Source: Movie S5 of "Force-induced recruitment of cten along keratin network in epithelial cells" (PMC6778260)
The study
The authors ask whether tensins, proteins of focal adhesions thought to link integrins to the actin cytoskeleton, respond to mechanical force. They press a micrometre-sized glass needle onto a sacrificial cell in an epithelial colony and pull it away, so that strain reaches the neighbouring cells through cell-cell contacts. The cells analysed are not touched by the needle.

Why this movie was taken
To compare cten (tensin 4) with zyxin, a focal adhesion protein already known to localise to force-bearing actin stress fibres. Live epithelial cells (most likely MDCK, dog kidney; the file does not say) express both tagged proteins. Three stacked panels show the same field: cten (top, grey), zyxin (middle, grey) and merge (bottom, cten green, zyxin red; overlap yellow). Spinning disk confocal, 40x objective, 37 °C. The needle is not labelled in the frames. The printed clock (read as minutes:seconds) runs from 00:00 to 02:40 over 33 frames, about 5 s apart. No scale bar.

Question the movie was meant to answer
How are cten and zyxin each distributed before and during stretch, and how do their distributions compare?

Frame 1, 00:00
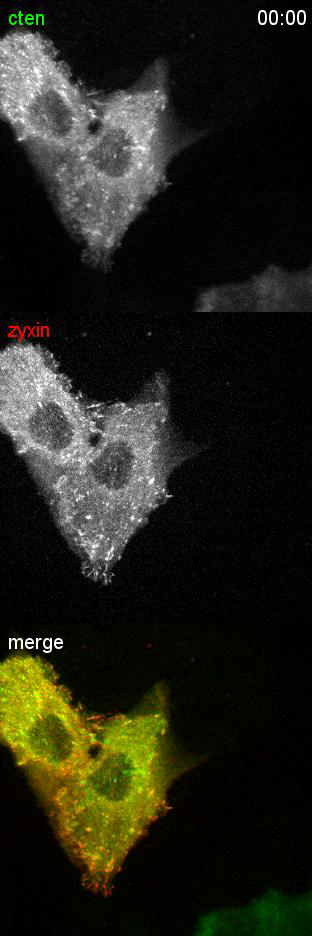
These epithelial cells grip the matrix through focal adhesions, where integrins connect via adaptor proteins to contractile actin bundles, and grip one another through junctions that anchor actin and keratin filaments, so a pull on one cell can reach its neighbours. Larger tensins bind both integrin tails and actin, but cten keeps the integrin-binding end and lacks the actin-binding region (PMC10305691). Zyxin's LIM domains bind tensed actin filaments directly (PMC11118565). The needle will strain the colony through a sacrificial neighbour, testing whether cten also responds to force and whether it goes where zyxin goes.

For now the two adjoining cells that express both proteins look unstretched, though the unlabelled needle means I cannot confirm that. Each keeps a large diffuse pool of both proteins in the cytoplasm, less in the nucleus, which could supply rapid recruitment. Both proteins also mark short streaks and dots, probably adhesions, but not in equal proportion: zyxin is relatively stronger in streaks at the cell margins, especially the pointed end far from the neighbour and the free edge near the contact, while cten is relatively richer in patches further inside. Neither outlines long, continuous fibres across the cell. A separate cell nearby shows cten but almost no zyxin, probably because its expression differs.

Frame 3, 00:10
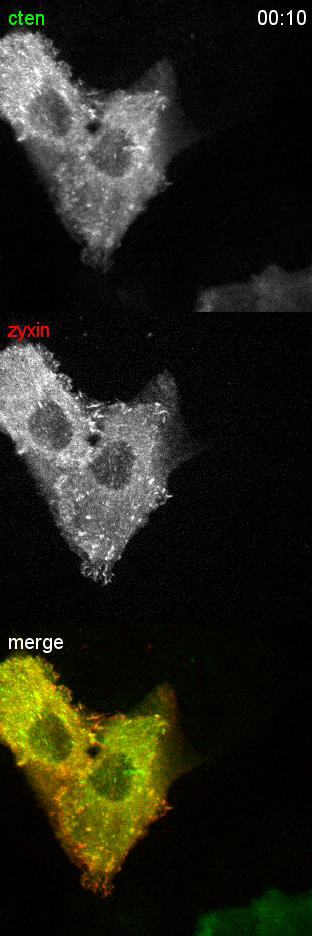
The cell with the pointed end seems to be starting to deform, which may be the first strain arriving, while its grip on the matrix holds. Little happens in the first five seconds. By 00:10 the faint, thin flap on the side away from its labelled neighbour has changed outline: its concave edge bulges outward, while its thin pointed corner does not advance, and adhesion streaks in the cell body and at the pointed end stay put. The flap probably lies above the focal plane or against an unlabelled neighbour. A needle pull through that neighbour would explain the sudden change, but ordinary protrusion could too.

Zyxin becomes stronger in short streaks at the cell corner beside the flap, but not measurably at the contact with the labelled neighbour. That would fit fast recruitment from the cytoplasm to the side about to be loaded, though a small focus shift could mimic it. Cten shows no clear gain there and keeps its inner patches. Neither protein yet marks long fibres, so any response is only beginning.

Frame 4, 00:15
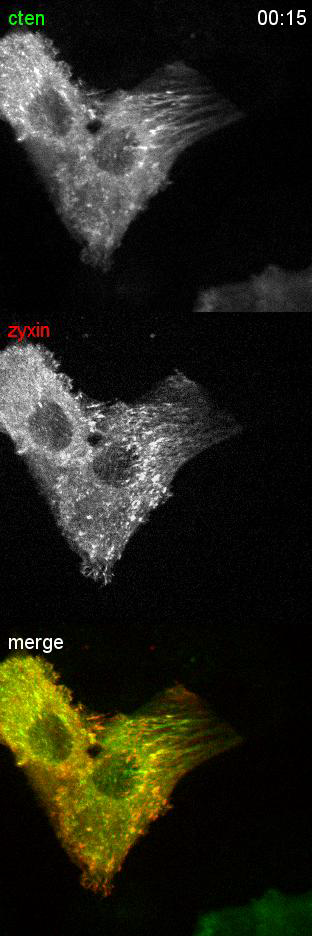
The needle's pull has now clearly reached the cell with the pointed end. In about five seconds, its side away from the labelled neighbour is drawn into a broad, tapering sheet, while the pointed end and the neighbour barely move, so their adhesions still hold. This speed and direction make ordinary protrusion, which I had left open, unlikely.

Cten now marks long, nearly parallel lines running from beside the nucleus into the sheet along the pull, probably filament bundles drawn taut. Zyxin joins it there, but in shorter, more broken streaks, and also brightens in patches along the stretched flank. At this first moment the two still overlap in the inner sheet about as well as they did before the pull, though the cten-rich bar beside the nucleus has relatively little zyxin.

Existing filaments were probably pulled straight while both proteins bound from the cytoplasm. Zyxin's LIM domains recognise tensed actin (PMC11118565), so its streaks probably sit on actin. Cten lacks the actin-binding region of larger tensins (PMC10305691), and other cells of this study align cten lines with keratin as well as actin, so keratin bundles are an equal candidate for its lines. Flattening of the sheet into focus could exaggerate the gain.

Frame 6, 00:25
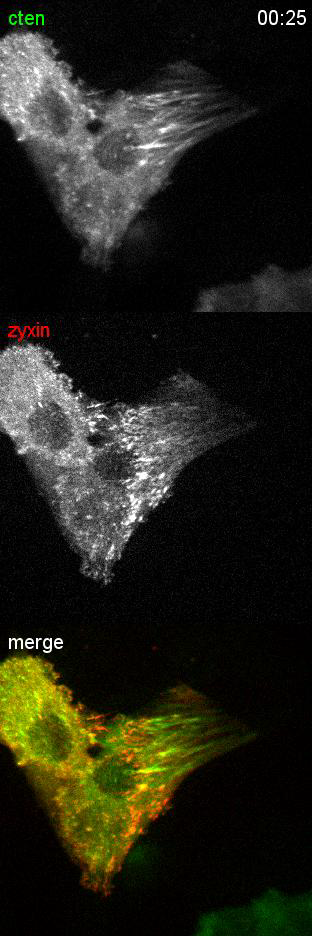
The pull continues, but the sheet now lengthens only a little every five seconds, while the pointed end and the labelled neighbour still hold. Under this sustained strain, cten and zyxin are starting to sort to different places within the same cell.

Cten strengthens along the long lines in the sheet, especially in thick bars beside the nucleus, and its patches in the lower cell body fade slightly. Zyxin gathers instead into short, dense streaks at the sheet's base and along the flank toward the pointed end. Further out in the sheet it keeps its fine lines without strengthening them. The overlap I described at 00:15 is therefore loosening because the two proteins build up in different places, not because zyxin leaves the sheet. Overlap persists mainly near the nucleus.

Zyxin's streaks are probably matrix adhesions resisting the pull, with cten favouring stretched filament bundles, actin or keratin, between them and the loaded junction; without a filament or adhesion marker this is a guess. Diffuse zyxin dims in the cell body, which fits recruitment from the cytoplasm, though thinning could contribute.

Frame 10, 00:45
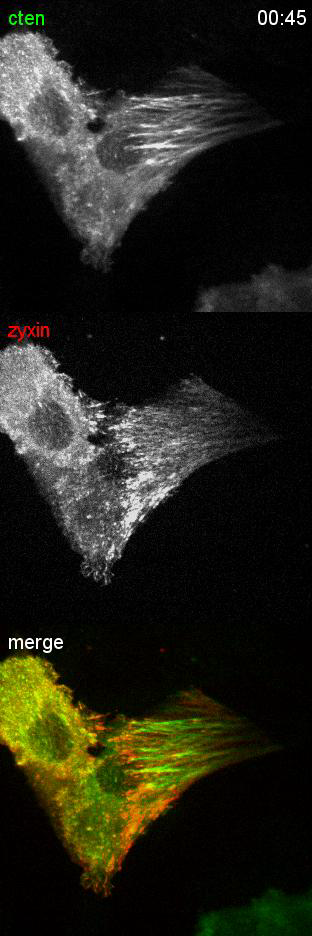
The cell is bearing a steadily rising strain, and its load-bearing structures are straightening and lining up with the pull. The sheet's tip advances at each step, adding nearly half again to its reach in 20 seconds, while the pointed end and labelled neighbour stay anchored. The ragged lower flank becomes a smooth inward curve, as expected when a free edge is pulled taut between two fixed ends.

Cten's short bars become longer, more parallel lines running from beside the nucleus into the sheet, probably as the pull straightens bundles and cten spreads along them. Zyxin's separate clumps on the flank fill into a dense band of aligned streaks, and its fine lines now extend further through the inner sheet. This weakens my 00:25 guess that zyxin's streaks are mainly matrix adhesions: some probably lie on tensed actin too.

Both proteins therefore respond to strain but are increasingly segregated, cten favouring the central lines and zyxin the flank and sheet base. One explanation is different filament systems: zyxin on tensed actin, and cten partly on stretched keratin, which it follows in another cell of this study. Different binding to the same actin bundles is also possible.

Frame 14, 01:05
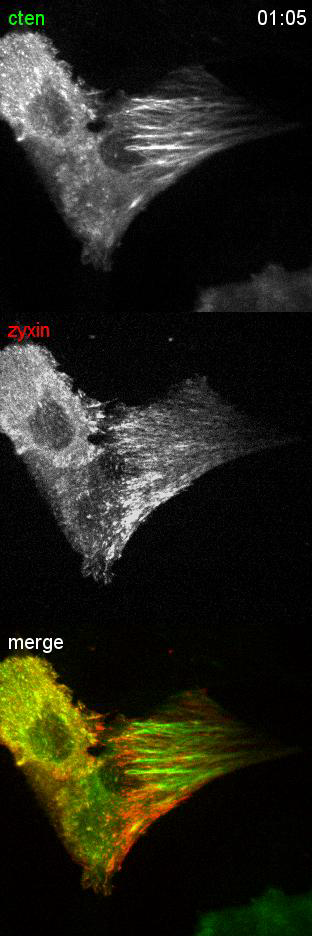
The stretched cell is now mostly holding and refining the load-bearing arrangement it built earlier. Its sheet still creeps outward at the tip while the pointed end and the labelled neighbour stay anchored, so the strain rises only slowly.

Cten stays on the same central lines, which become straighter and more distinct. This persistence suggests stable binding, or steady exchange, on bundles kept under tension. Zyxin's dense flank band opens into finer streaks angled along the edge toward the sheet, probably as structures there turn to follow the pull. Zyxin brightens slightly along this flank while its diffuse signal in the cell body keeps falling. The barely deformed neighbour stays constant, so bleaching does not explain that loss; the flank is probably still drawing zyxin from the cytoplasm.

The new event is on the flank: cten steadily brightens in a short streak already rich in zyxin. The segregation I described is therefore not fixed. Cten may bind some loaded structures later than zyxin, or this site, an adhesion or filament bundle, may only now carry enough tension.

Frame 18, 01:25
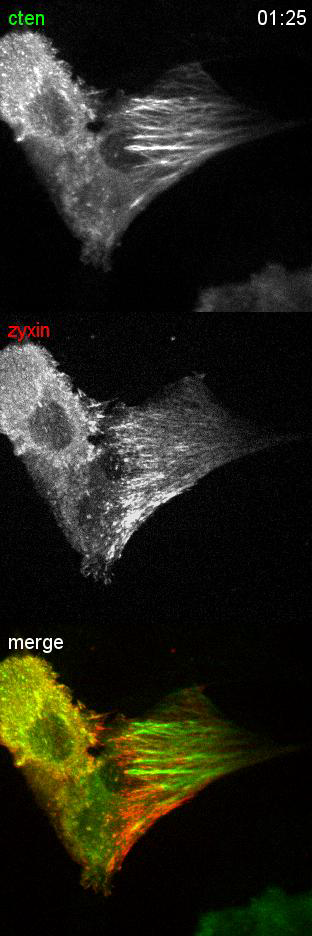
The stretched cell has settled close to a steady state, holding its load with structures already in place. The sheet's tip and free corner creep outward only slightly, and the pointed end and labelled neighbour stay anchored, so little new strain is being added.

Cten keeps its bright central lines and the flank streak it entered earlier, while a few thinner lines between them become slightly clearer. Zyxin keeps its dense flank band and its short streaks at the sheet base, with only faint lines further out. Neither protein visibly moves into the other's main territory. With the cell this still, movement between channel exposures can no longer explain much of the mismatch I cautioned about at 00:15, so the partial segregation is probably real.

Its persistence for about a minute argues against a brief difference in arrival time alone. The two proteins probably prefer different loaded structures or binding sites, although steady signal cannot distinguish stable binding from balanced exchange.

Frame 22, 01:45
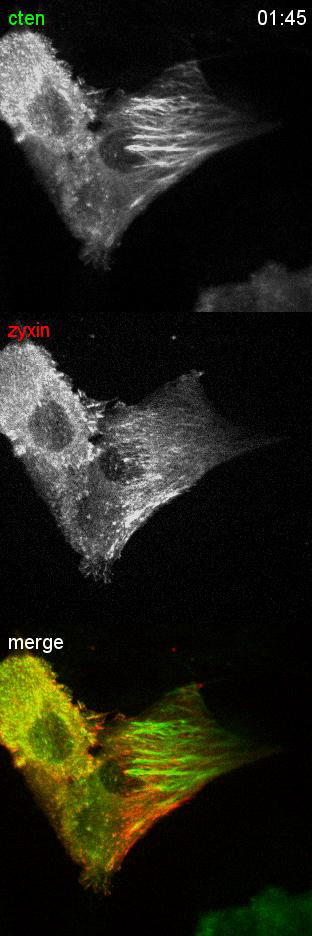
The strain on the stretched cell has begun to ease. The sheet's tip, which had been held out nearly still, now draws back a little, mostly in one step after 01:35, while the pointed end, free corner and labelled neighbour stay in place. A slight needle retreat or slipping at the loaded junction could explain this.

Zyxin responds more visibly than cten. Its streaks at the sheet base fade and break up in the same five seconds as the tip's step back, and its flank band thins. Meanwhile its diffuse signal in the cell body, which had been falling since the pull arrived, starts to rise. Zyxin is therefore probably leaving loaded structures for the cytoplasm, and the neighbour's steady signal rules out bleaching as the main cause. When contractility is blocked in other cells, zyxin is among the first proteins to leave focal adhesions (PMC3767655). Cten keeps its bright central lines, with perhaps a little waviness as tension falls, so it may be held more stably or on bundles still loaded. The nucleus beside the sheet becomes clearer, so some local change of height is possible.

A second nucleus-like dark area lies in the body, so the "cell" I described may be binucleate or two tightly joined cells.

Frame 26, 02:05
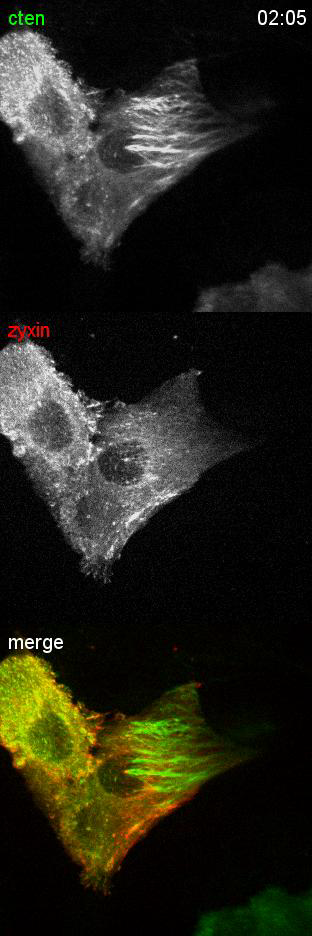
The stretched cell unloads in steps, and its two proteins let go at different rates. The tip holds until 01:50, then jumps back by 01:55, its largest retreat in this interval, and afterwards slips only slightly, while the free corner and pointed end hold. By 02:00 a faint, blurred cten signal stands out beyond the tip and moves outward as the tip retreats. It carries cten but little zyxin, so it probably belongs to another cell, perhaps the pulled partner, and the loaded junction may be slipping or peeling rather than the needle returning.

Zyxin loses many remaining streaks at the sheet base in the same step as the tip's jump and becomes nearly diffuse in the sheet, with a thinner flank band left behind. Its diffuse signal in the cell body keeps recovering, as expected if released zyxin rejoins the cytoplasm. The labelled neighbour keeps its pattern and sharpness, so bleaching or a field-wide focus change cannot explain the loss, though the sheet itself may have lifted.

Cten stays bright on the central lines, though the upper ones look wavier, as slackening bundles would. It does fade from the flank streak it joined around 01:05, leaving zyxin dominant there, so cten's binding is reversible at some sites.

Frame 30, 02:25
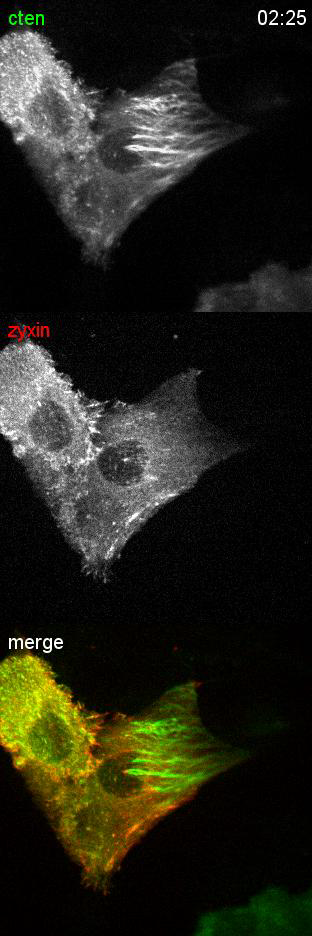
The stretched cell goes on unloading, but slowly, and its proteins change little now. The sheet's tip draws back a little further, and the free edge between tip and free corner becomes a smoother inward arc, as a contractile edge does when it hangs between fixed points. Over the same 20 seconds the blurred, cten-rich piece beyond the tip travels outward, so a clear gap opens between them. Something is still being drawn away from the colony, which argues against a simple needle retreat: the stretched cell has probably slipped off, or partly let go of, the cell that was pulling it.

Most zyxin loss is over. Zyxin is diffuse in the sheet, yet a short flank streak toward the pointed end stays bright, as do a few small streaks over the nucleus, near the inner ends of cten lines. These sites probably still carry tension, or are matrix adhesions that hold zyxin without the added pull.

Cten keeps its central lines, slightly wavy, about 50 s after the tip began retracting. Its persistence there supports slower release than zyxin, but residual tension on those bundles could equally explain it.

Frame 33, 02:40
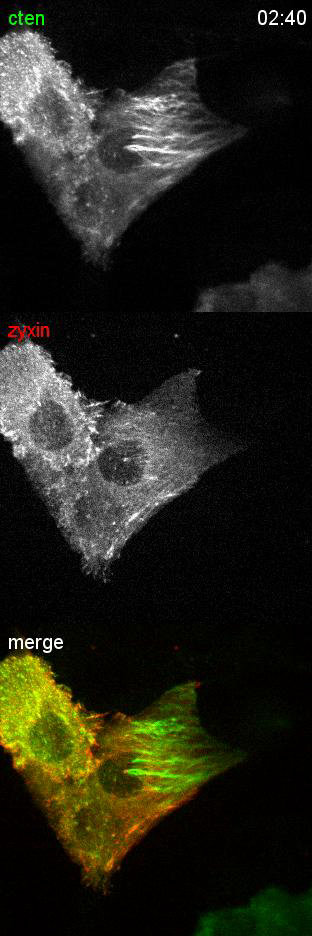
The stretched cell ends the movie almost still, having lost more than half of the reach it gained, with cten and zyxin still arranged differently. The tip draws back barely, if at all, and the pointed end and labelled neighbour hold. The blurred cten-rich piece also stops moving away, so whatever was pulling has probably halted, with the gap between it and the tip still open.

Cten stays on the central lines, still slightly wavy, more than two minutes after the pull arrived. Zyxin stays diffuse in the sheet, where its fine lines have faded to about their contrast before the pull, and concentrated in the flank streaks, with small streaks over the nucleus and at the neighbour contact.

Part of the extension remains, so the cell may still carry some load, or its filament bundles may have slipped or remodelled to a longer resting shape. Zyxin's loss fits relaxation of tensed actin.

In this cell, then, both proteins respond to stretch, but cten marks long lines more strongly and persistently, overlapping zyxin only partly. Without an actin or keratin marker or a force measurement, this movie cannot say what those lines are. Calling them tensed actin stress fibres is only one reading, since cten lines also follow keratin in another cell of this study.

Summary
Epithelial cells resist a pull through matrix adhesions, cell-cell junctions and the actin and keratin filaments linking them. At 00:00 cten and zyxin are mostly diffuse, with short streaks and dots. By 00:15 the pull draws one cell (possibly two joined cells, since a second nucleus-like area appears later) into a tapering sheet, while its pointed end and labelled neighbour hold.

Within seconds cten marks long lines along the pull, while zyxin gathers in short streaks on the flank and at the sheet base and drains from the cytoplasm. By 01:05 both patterns are straighter and more aligned, and zyxin also forms fine lines in the sheet. Near-steady holding follows until about 01:35.

The tip then retracts in steps and, by 02:40, has lost more than half of its gain, although the free corner stays extended. A blurred, cten-rich piece moves away beyond it, so the loaded junction probably slipped. Zyxin fades from much of the sheet and partly refills the cytoplasm, while cten stays on its lines.

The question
Before stretch (00:00), both proteins are diffuse and overlap in probable adhesions, zyxin relatively stronger at the margins and cten in inner patches. During stretch (00:15 to 01:25), both concentrate along the pull; they overlap well at first, then sort apart. Cten is strongest on long central lines. Zyxin is strongest in flank and base streaks, with fainter lines in the sheet. After the tip retracts (02:05, 02:40), zyxin's lines are largely lost and cten's remain.

The movie clearly shows two rapid, distinct redistributions, best at 00:25 and 01:05. It answers only partly whether both proteins mark strained stress fibres: it shows one stretched cell, with no filament marker, force measurement or visible needle. Cten lacks the actin-binding region of larger tensins (PMC10305691). In companion movies, its lines follow keratin 18 as well as actin, and still form in a cell labelled +CD (probably cytochalasin D, which disrupts actin). Cten may therefore mark stretched keratin here while zyxin marks tensed actin.

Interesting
1. The response depends on history. The tip reaches about as far at 00:20 and 02:40, yet late cten lines are stronger and zyxin's lines in the sheet are back near their starting contrast. Cten may release slowly, or bundles may have remodelled. In a companion movie, cten also stays concentrated for over a minute after the stretched cells recoil. Fairly sure: the neighbour's steady signal excludes bleaching, though local lifting may contribute. Test with stretch-release cycles, a force sensor and photobleaching recovery of both proteins.

2. Cten joins a zyxin-rich flank streak around 01:05 and fades there by 02:05, while zyxin persists. Cten may need higher load, or a different partner, at that site. Low confidence, since it is one streak. Test with actin, keratin and paxillin markers, total internal reflection imaging and graded pulls.

3. The labelled neighbour barely deforms and grows no comparable cten lines, though it adjoins the stretched cell. Matrix adhesions in the stretched cell may absorb most of the load before it reaches the next junction. Moderately sure of the observation, less of the cause. Test with traction force microscopy and weakened adhesions.

